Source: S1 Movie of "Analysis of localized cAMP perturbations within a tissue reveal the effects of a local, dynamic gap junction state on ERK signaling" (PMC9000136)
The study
The authors use bPAC, a blue-light-activated adenylyl cyclase that makes cAMP, to raise cAMP in chosen cells of cultured MDCK (dog kidney) epithelial monolayers, and follow ERK activity in single cells.

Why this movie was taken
It is the reference case, an all-emitter monolayer in which every cell carries bPAC and the whole field gets the same light. No drug is mentioned. Grey shows ERK-KTR-YFP, a reporter that sits more in the cytoplasm when ERK is active and more in the nucleus when it is less active. Display is capped at half the peak fluorescence, so a few bright cells may look saturated. White numbers appear to label tracked nuclei. The plot below shows the light input: full-amplitude pulses at about 40-80 and 120-160 min, on an axis of about 200 min. Widefield, 40x objective; about 1 min per frame, judged from the axis and frame count. No scale bar.

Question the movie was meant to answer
Does the reporter's distribution in the cells change over time with the light input, and how do the two pulses and different cells compare?

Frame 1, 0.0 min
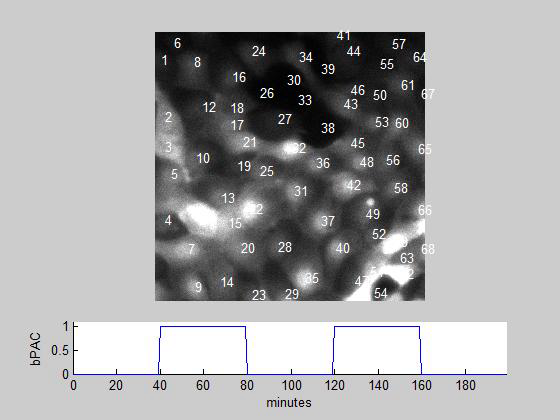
This is a sheet of MDCK kidney epithelial cells, joined to their neighbours and each carrying bPAC and the ERK reporter. Blue light makes bPAC convert ATP into cAMP; in the dark, synthesis falls and phosphodiesterases clear the cAMP. In other cells, cAMP acts through PKA and Epac and can raise or lower ERK signaling, depending partly on which Raf and Rap proteins dominate. ERK phosphorylates the KTR, favouring its export from the nucleus; when ERK activity drops, phosphatases let it return. Because every cell is a potential emitter under the same light, the experiment asks how ERK responds when neighbours are driven together, and whether a second pulse repeats the first.

The sheet is unlit, 40 min before the first pulse, yet ERK activity looks low in most cells. About nine in ten readable cells hold more reporter in the nucleus than around it, typically about 1.5-fold and close to 2-fold in 9, 32, 37, 40, 35 and 42; a few, such as 18, are near even, so set points differ. Cells 26, 27, 33 and 38 are very dim, and the dark areas by 4 and 54 lie beside far brighter neighbours, so none of these can be read. Total brightness mostly reflects reporter expression; the nucleus-to-cytoplasm contrast within each cell is the readout to follow, though blur and saturation limit it in the brightest cells.

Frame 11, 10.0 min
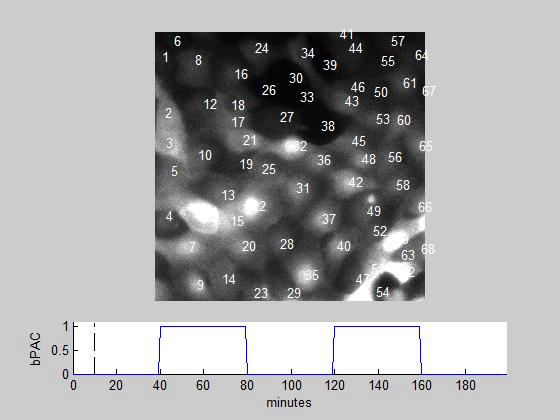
The unlit sheet keeps its low ERK activity for about the first six minutes, then begins to release the reporter from its nuclei. Until then the typical nucleus stays about 1.5 to 1.6 times as bright as its surroundings; by 8-10 min the contrast has fallen by roughly a tenth, in most readable cells. The loss is clearest in 21, which drops by about a quarter, and in 13 and 25, while 9, 22, 32 and 43 hardly change. Cells 31, 35, 37, 40 and 42 still concentrate reporter in their nuclei but less strongly.

A small shift shared by separated cells, with no light input, suggests ERK activity is starting to rise across the sheet from a common cause, perhaps recovery from handling or stray light before imaging; a slight focus change could still contribute to a change this small. The bright centres of 22 and the cell between 4 and 15 sit at the display cap, so their nuclear change is hidden. The labelled nuclei move together, which points to drift of the whole sheet rather than cell migration.

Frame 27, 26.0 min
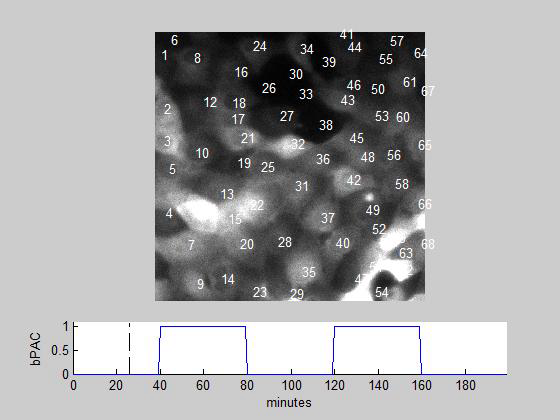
Before any light pulse, ERK activity rises across the whole sheet: every readable cell shifts reporter from nucleus toward cytoplasm between 10 and 26 min. The typical nucleus goes from about 1.4 times its surroundings to nearly equal, steeply until about 20 min and more slowly after. The change is as strong in 37 and 42 as in 31, 35 and 40, and it also appears in dimmer cells such as 8 and 28.

Nuclei lose signal while the cytoplasm around them brightens slightly, as export predicts and bleaching does not. Blur could also lower the contrast, but 8, 13, 17 and 18 now have interiors dimmer than their surroundings, which blur of a bright nucleus cannot produce.

In MDCK and other epithelia, ERK can pulse spontaneously and spread between neighbours through shed EGFR ligands. Here the cells change gradually and together without a visible travelling front, so a common cause is more likely: probably the sheet is leaving an inhibited state set by handling, medium change or light exposure before imaging. The unlit baseline is therefore moving, and a pulse response must be judged against the level just before it.

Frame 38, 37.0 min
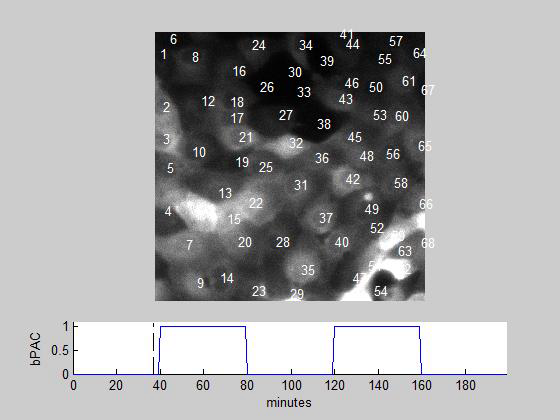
The sheet finishes its unlit rise in ERK activity and levels off; the first pulse is still about three minutes away, so none of this is a bPAC response to it. Most readable cells lose a little more nuclear contrast after 26 min, about 7% in the typical cell, and from about 34 min nucleus and surroundings stay nearly equal. Cells 37, 40 and 42 no longer concentrate reporter in their nuclei: 37 and 21 show dim interiors inside brighter rims, so their clearer nuclear outlines mark reporter that has left. Cell 32 still holds a bright centre, and 9 and 48 a weaker one.

Cell 22 dims as a whole, but its nucleus loses more than its cytoplasm, so further export is added to bleaching or a fall in overall signal. Cell 32 and the cell between 4 and 15 dim without a clear shift between compartments, and saturation still hides part of the latter. The system now has a fairly flat, more active baseline, with cells settled at different levels, from which the light can pull ERK down.

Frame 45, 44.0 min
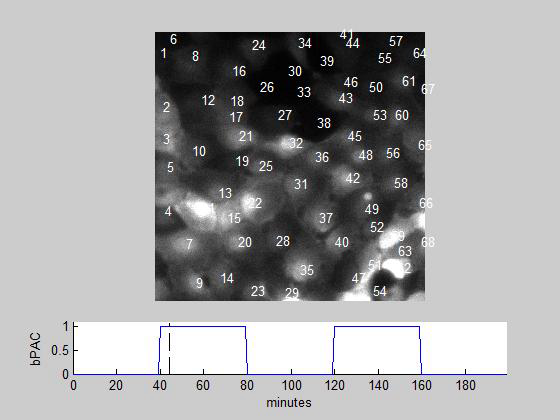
Within about four minutes of the light coming on, ERK activity falls across the sheet. Little differs at 40 min, but by 42 min nearly every readable cell has begun to gather reporter in its nucleus, and by 44 min the typical nucleus is about 1.5 times as bright as its surroundings, against nearly equal at 37 min. Compact bright nuclei appear above dimming cytoplasm in 22, 32 and the cell between 4 and 15; nuclei also stand out more in 7, 20, 36 and 48, and the saturated strip near 59 and 62 breaks into separate nuclear spots. Cells 35, 37 and 42 respond too, because they had emptied much of their nuclear reporter during the baseline.

The near-simultaneous onset fits every cell making its own cAMP rather than a relayed wave. Probably PKA restrains Raf, so MEK and ERK activity drop and phosphatases let the reporter return to the nucleus; the short lag would suit those steps. In MDCK cells, forskolin, which also raises cAMP, lowers ERK phosphorylation as PKA activity increases [PMC10772552]. The opposite changes in the two compartments argue against bleaching, though a direct effect of blue light is not excluded.

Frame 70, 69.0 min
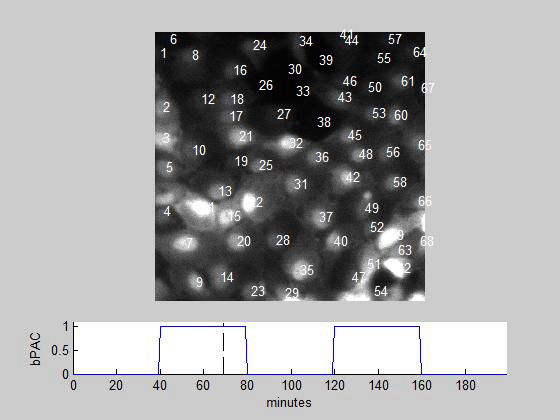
The sheet holds ERK activity low for as long as the light stays on. The fall deepens quickly to about 50-52 min, when the typical nucleus is about twice as bright as its surroundings, then levels off with little change to 69 min. Cells 7, 9, 20, 21 and 22 now keep the reporter in compact nuclei above dimmer cytoplasm. Cells differ in speed: 20, 31 and 35 are nearly complete 7-9 min after light-on, while 8, 9, 60 and especially 13 take longer, but they share the direction. The display cap hides any further rise in 22.

The plateau shows no early peak and no visible recovery by 69 min. Probably bPAC synthesis and phosphodiesterase breakdown have reached a balance, with cAMP, likely through PKA, holding the Raf-MEK-ERK pathway down. The speck by 49 fades rather than sharpens, so better focus is an unlikely cause, although a direct effect of blue light remains possible.

Cells 40 and 42 become more nuclear than in the opening frame, so even in that low state they had some ERK activity left to lose.

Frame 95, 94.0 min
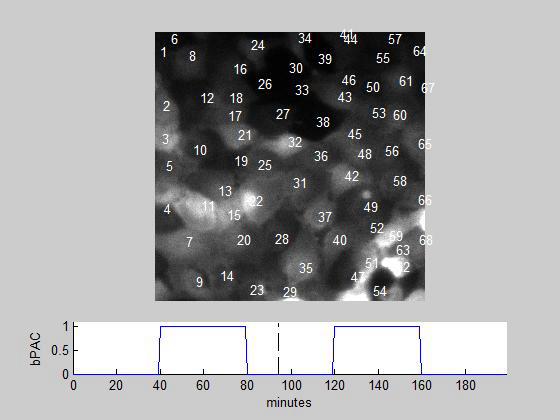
ERK activity recovers across the sheet once the light goes off, showing that the cells' inhibition is reversible. Cells hold most of the reporter in their nuclei to 82 min; nuclei begin to fade by 83-84 min, pass half-way at about 88 min, and slow after about 92 min. Cells 7, 15, 20 and 31 lose their compact nuclear signal while the surrounding cytoplasm brightens, as expected for export rather than bleaching. Cell 31 is among the fastest. Cell 11, the one I called unlabelled between 4 and 15, has largely evened out by 94 min, while 22 still has a bright centre and 42 keeps some nuclear excess.

The lag probably reflects bPAC shutting off, phosphodiesterases clearing cAMP and PKA's targets being dephosphorylated before Raf-MEK-ERK restarts and phosphorylates the reporter. In pancreatic beta-cells carrying bPAC, cAMP settles within about eight minutes of darkness [PMC5571193], a similar scale. Recovery takes about twice as long to reach half-way as inhibition did, which argues against an instantaneous optical effect of the light, though not against a biological one. Staggered timing may reflect different bPAC levels or cAMP clearance.

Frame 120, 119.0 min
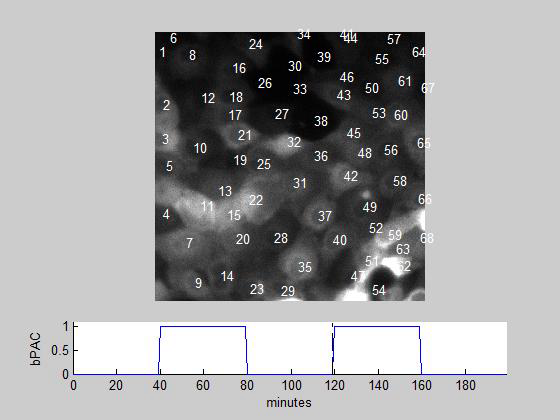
ERK activity keeps recovering after the first big return, then settles near its pre-pulse level before the second pulse, due in about a minute. The typical nucleus drifts from about 1.07 times its surroundings at 94 min to about 0.95, close to the 1.0 seen just before the first pulse. Cell 22 finishes late: its bright centre at 94 min fades to a nearly even glow by about 106 to 111 min but remains more nuclear than before the pulse. Its overall dimming may include bleaching.

Cells 21, 37 and 40 again show dimmer nuclear interiors inside brighter rims, clearest in 37 and 40 from about 106 min and in 21 by 119 min. Cells 21 and 37 already had this form at the end of the baseline, so it marks a return of ERK activity rather than a clear rebound. A few cells, including 9, 35 and 36, end somewhat lower in nuclear contrast than before the pulse, while 13 and 22 end higher, so any overshoot is small and uneven; slow continuation of the baseline rise would explain it equally well. Cells 32 and 42 keep more nuclear signal.

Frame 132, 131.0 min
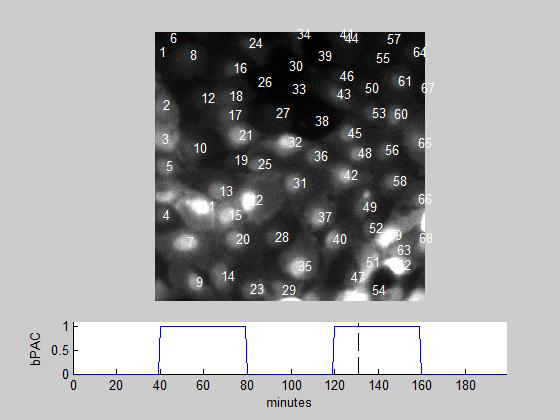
The second light pulse drives ERK activity down again across the sheet, with much the same timing as the first. Little changes by 121 min, nearly every readable cell is shifting by 122 min, and by 125 min 7, 11, 20, 32 and 35 gather reporter in their nuclei as their cytoplasm dims. Half of the shift is done about five minutes after light-on, against about four the first time; it slows after 129 min, with the typical nucleus again about twice as bright as its surroundings by 131 min.

The repeat ties the inhibition to the light rather than to baseline drift, though a direct blue-light effect remains untested. The cells show no loss of sensitivity: probably bPAC makes cAMP afresh and PKA can again restrain Raf-MEK-ERK. PKA can activate phosphodiesterases in other cells, but any such feedback has not visibly blunted this response.

Cells 21, 37 and 40 turn from dim interiors with brighter rims to bright nuclei, supporting the view that those interiors were nuclei depleted of reporter by active ERK.

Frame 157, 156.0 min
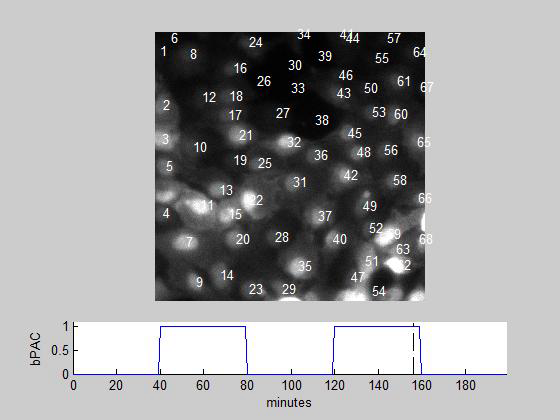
The sheet keeps ERK activity low through most of the second pulse, repeating the first pulse's sustained plateau. Cells 7, 20, 32, 35 and 42 hold the reporter in their nuclei from 131 to 156 min, and 37 and 40 stay nuclear rather than regaining their dim interiors. The typical nucleus stays about twice as bright as its surroundings, the same depth as in the first pulse. The reporter can shuttle within minutes, so this needs continuing inhibition: probably bPAC keeps replacing the cAMP that phosphodiesterases destroy, and PKA keeps restraining Raf-MEK-ERK.

The nuclear centres of 11 and 22 slowly lose brightness, but the cytoplasm around them dims at least as much, so their nuclear contrast holds or rises slightly. That fits bleaching rather than reporter export, and 59 and the speck by 49 dim too. A few cells, clearest in 31, lose a little contrast, up to about a tenth, while 8, 13 and 59 gain. The sheet therefore shows no shared escape from inhibition: neither phosphodiesterase feedback nor weakening bPAC output visibly releases ERK during 40 min of light.

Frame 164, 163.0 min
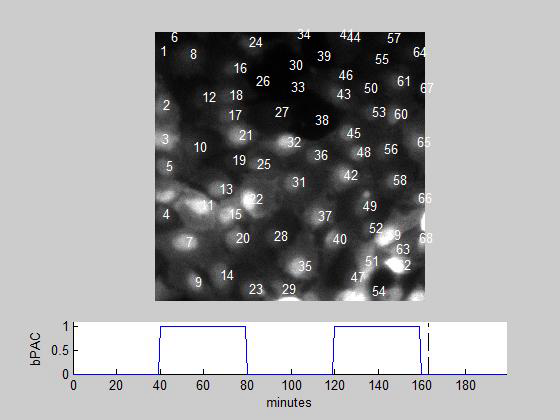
The sheet still holds ERK activity low three minutes after the second pulse ends, with only a faint start of release. Cells 7, 20, 22, 32, 35, 37, 40 and 42 keep the reporter in their nuclei through the switch-off at 160 min and on to 163 min, so the inhibition outlasts the light. The typical nuclear contrast is unchanged at 162 min and only about 3% lower at 163 min, within the scatter of most single cells; 28 and 31 show the clearest early loss. Probably bPAC is already switching off, but leftover cAMP and phosphorylated PKA targets still restrain Raf-MEK-ERK.

The brightest cells do not lead. Cells 11 and 22 keep the same contrast from 159 to 163 min, and 59 eases only slightly, with saturation hiding part of any nuclear change. The small lag is about what followed the first pulse, when nuclei began to fade three to four minutes after switch-off.

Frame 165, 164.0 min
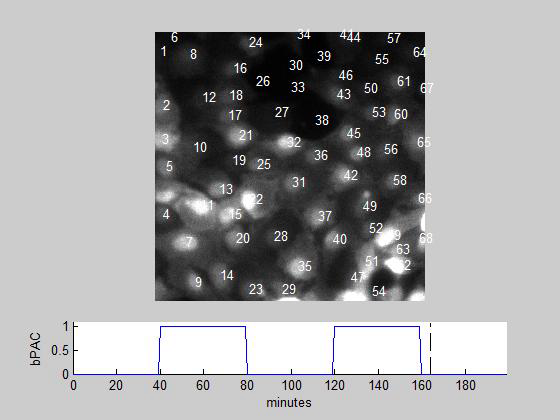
ERK activity is just starting to recover across the sheet four minutes after the light went off, although most of the inhibition remains. The typical nuclear contrast has slipped about 7% below its lit plateau, with most readable cells now below their plateau scatter; 28, 31, 35 and 37 have lost about a tenth. Cells 7, 20, 32, 40 and 42 still keep most reporter in their nuclei, so the change is hard to see by eye.

Cells 11, 22 and 59 look brighter in their centres than a minute ago, but the whole field brightens by about a tenth in this frame, cytoplasm included, so this is a change of exposure or display rather than reporter return. Their nuclear contrast does not rise.

The timing fits the first pulse, when nuclei began to fade about three to four minutes after switch-off. Probably residual cAMP and still-phosphorylated PKA targets continue to restrain Raf-MEK-ERK, but the balance has begun to tip back toward reporter export.

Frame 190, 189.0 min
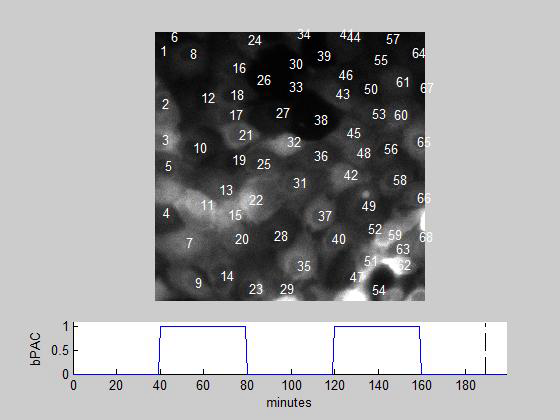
ERK activity recovers across the sheet a second time, so the cells remain able to reverse the inhibition after two pulses. Between 164 and 168 min, cells 7, 20, 31, 35 and 40 lose much of their compact nuclear signal. The typical cell is half-way about 9 min after switch-off, against 8 min the first time; by about 172 min roughly two-thirds of the loss is complete, 11 and 15 blend into the surrounding cytoplasm, and a slower tail follows. The timing probably again reflects cAMP clearance and PKA-target dephosphorylation.

Cell 22 is late again: its bright centre persists through 176 min and evens out only by about 185 to 189 min. Saturation may hide its early export, but its bright neighbour 11 recovers sooner. The order repeats across the sheet, not only in 22: 28 and 31 are fast after both pulses, and 17, 42 and 59 are slow after both. That points to a lasting property of each cell, perhaps its bPAC level or rate of cAMP breakdown.

Cells 21, 37 and 40 regain dim interiors within brighter rims, while 32 and 42 keep more central signal, so the cells return to much the same individual levels as after the first pulse.

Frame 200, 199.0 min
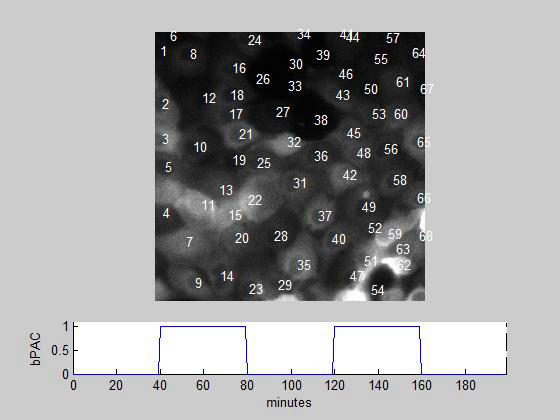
The sheet keeps its recovered ERK activity through the last ten minutes, 29 to 39 min after the light went off, with no sign that inhibition returns in the dark. Nuclear contrast even slips a little further, about 6% in the typical cell and in the same direction in every readable one, so the last of the recovery or a slow baseline rise is still under way. Cells 7, 11, 15 and 20 keep an even or cytoplasmic reporter signal. Probably cAMP is back near its resting level, and Raf-MEK-ERK phosphorylation of the reporter is again nearly balanced by phosphatases.

Cells 21, 37 and 40 keep dim interiors within brighter rims, while 22, 32 and 42 retain more central signal, so the cells settle at different levels. The typical contrast is slightly lower than at the end of the baseline; a brief overshoot should decay, whereas this keeps deepening, so slow drift or a lasting higher set point fits better.

Across the movie, both pulses lowered ERK activity within minutes, held it down to the same depth, and allowed recovery after a short lag. Without a light-only control lacking bPAC, attributing this to cAMP remains an inference.

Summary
In this MDCK sheet, blue light should make every cell's bPAC produce cAMP, which probably acts through PKA to restrain Raf-MEK-ERK. With less ERK phosphorylation, the KTR returns to the nucleus. The sheet does not start at rest: most readable cells open with nuclei about 1.5 times as bright as their surroundings, and between about 6 and 34 min nearly all of them export reporter until the two are about equal, without any pulse. During the first pulse, cells across the sheet gathered reporter in their nuclei from about 42 min, were half-way at 44 min, reached about 2-fold contrast by 50-52 min, and held it until the light ended. ERK activity began to recover at 83-84 min and was half-way at about 88 min, later in 22. The second pulse lowered it again from 122 min to the same plateau, which held through 160 min with no shared escape. Recovery began at 163-164 min, was half-way at about 169 min and slowed after 172 min, with a slight further drift to 199 min. The recovered state is close to the late baseline, only a few percent lower in nuclear contrast, rather than a rebound.

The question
Yes: the reporter's distribution follows the light. All 27 cells that could be followed become more nuclear during both pulses and return afterward; 37 versus 69 min, and 156 versus 199 min, show it best. The two pulses match in direction, onset, depth and reversibility, with no desensitization and no early overshoot within a pulse. Cells differ in starting level, speed and timing: 22, 42, 59 and 17 recover late and 28 and 31 early, while 32 and 42 keep more central signal. Blur, label overlap and the display cap make the contrasts approximate and unreliable in 11, 22 and 59. This movie cannot by itself show that cAMP is the cause. In two companion movies with one or a few emitters, the other labelled cells, apparently receivers without bPAC, shift only about 1.25-fold in the first pulse against about 2-fold here. That argues against a large direct effect of blue light if they saw the same light, and their small shift could be cAMP leaking from emitters.

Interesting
First, the opening frame partly resembles the lit state in nearly the whole sheet, and that state fades over some 25 min. Nuclei lose signal while cytoplasm gains it, and some interiors become darker than their surroundings, so focus alone cannot explain it. Cells may have been recovering from stray light or handling; the companion movies with one or a few emitters show at most a small early fall. Confidence that it is real export is fairly high, but low for the cause. Prolonged dark adaptation, with and without deliberate pre-exposure and in cells lacking bPAC, would test this.

Second, inhibition is half complete 4-5 min after light-on, but release takes 8-9 min to reach half-way and has a slow tail. Slow cAMP clearance or PKA-target dephosphorylation could give cells a short memory of the signal; in bPAC-carrying beta-cells cAMP settles within about 8 min of darkness [PMC5571193]. Confidence in the asymmetry is high, in its cause moderate. A cAMP sensor beside the KTR, with phosphodiesterase inhibition, could separate these steps.

Third, cells recover in much the same order after both pulses (rank correlation about 0.8, also without the saturated cells), with 22 late and neighbouring 11 sooner. Slow cells may have more bPAC or weaker phosphodiesterase activity. Cell geometry and blur could also shape the apparent order, so confidence in a lasting biochemical difference is moderate. Unsaturated ratios over repeated pulses, with bPAC abundance measured per cell, would test it.

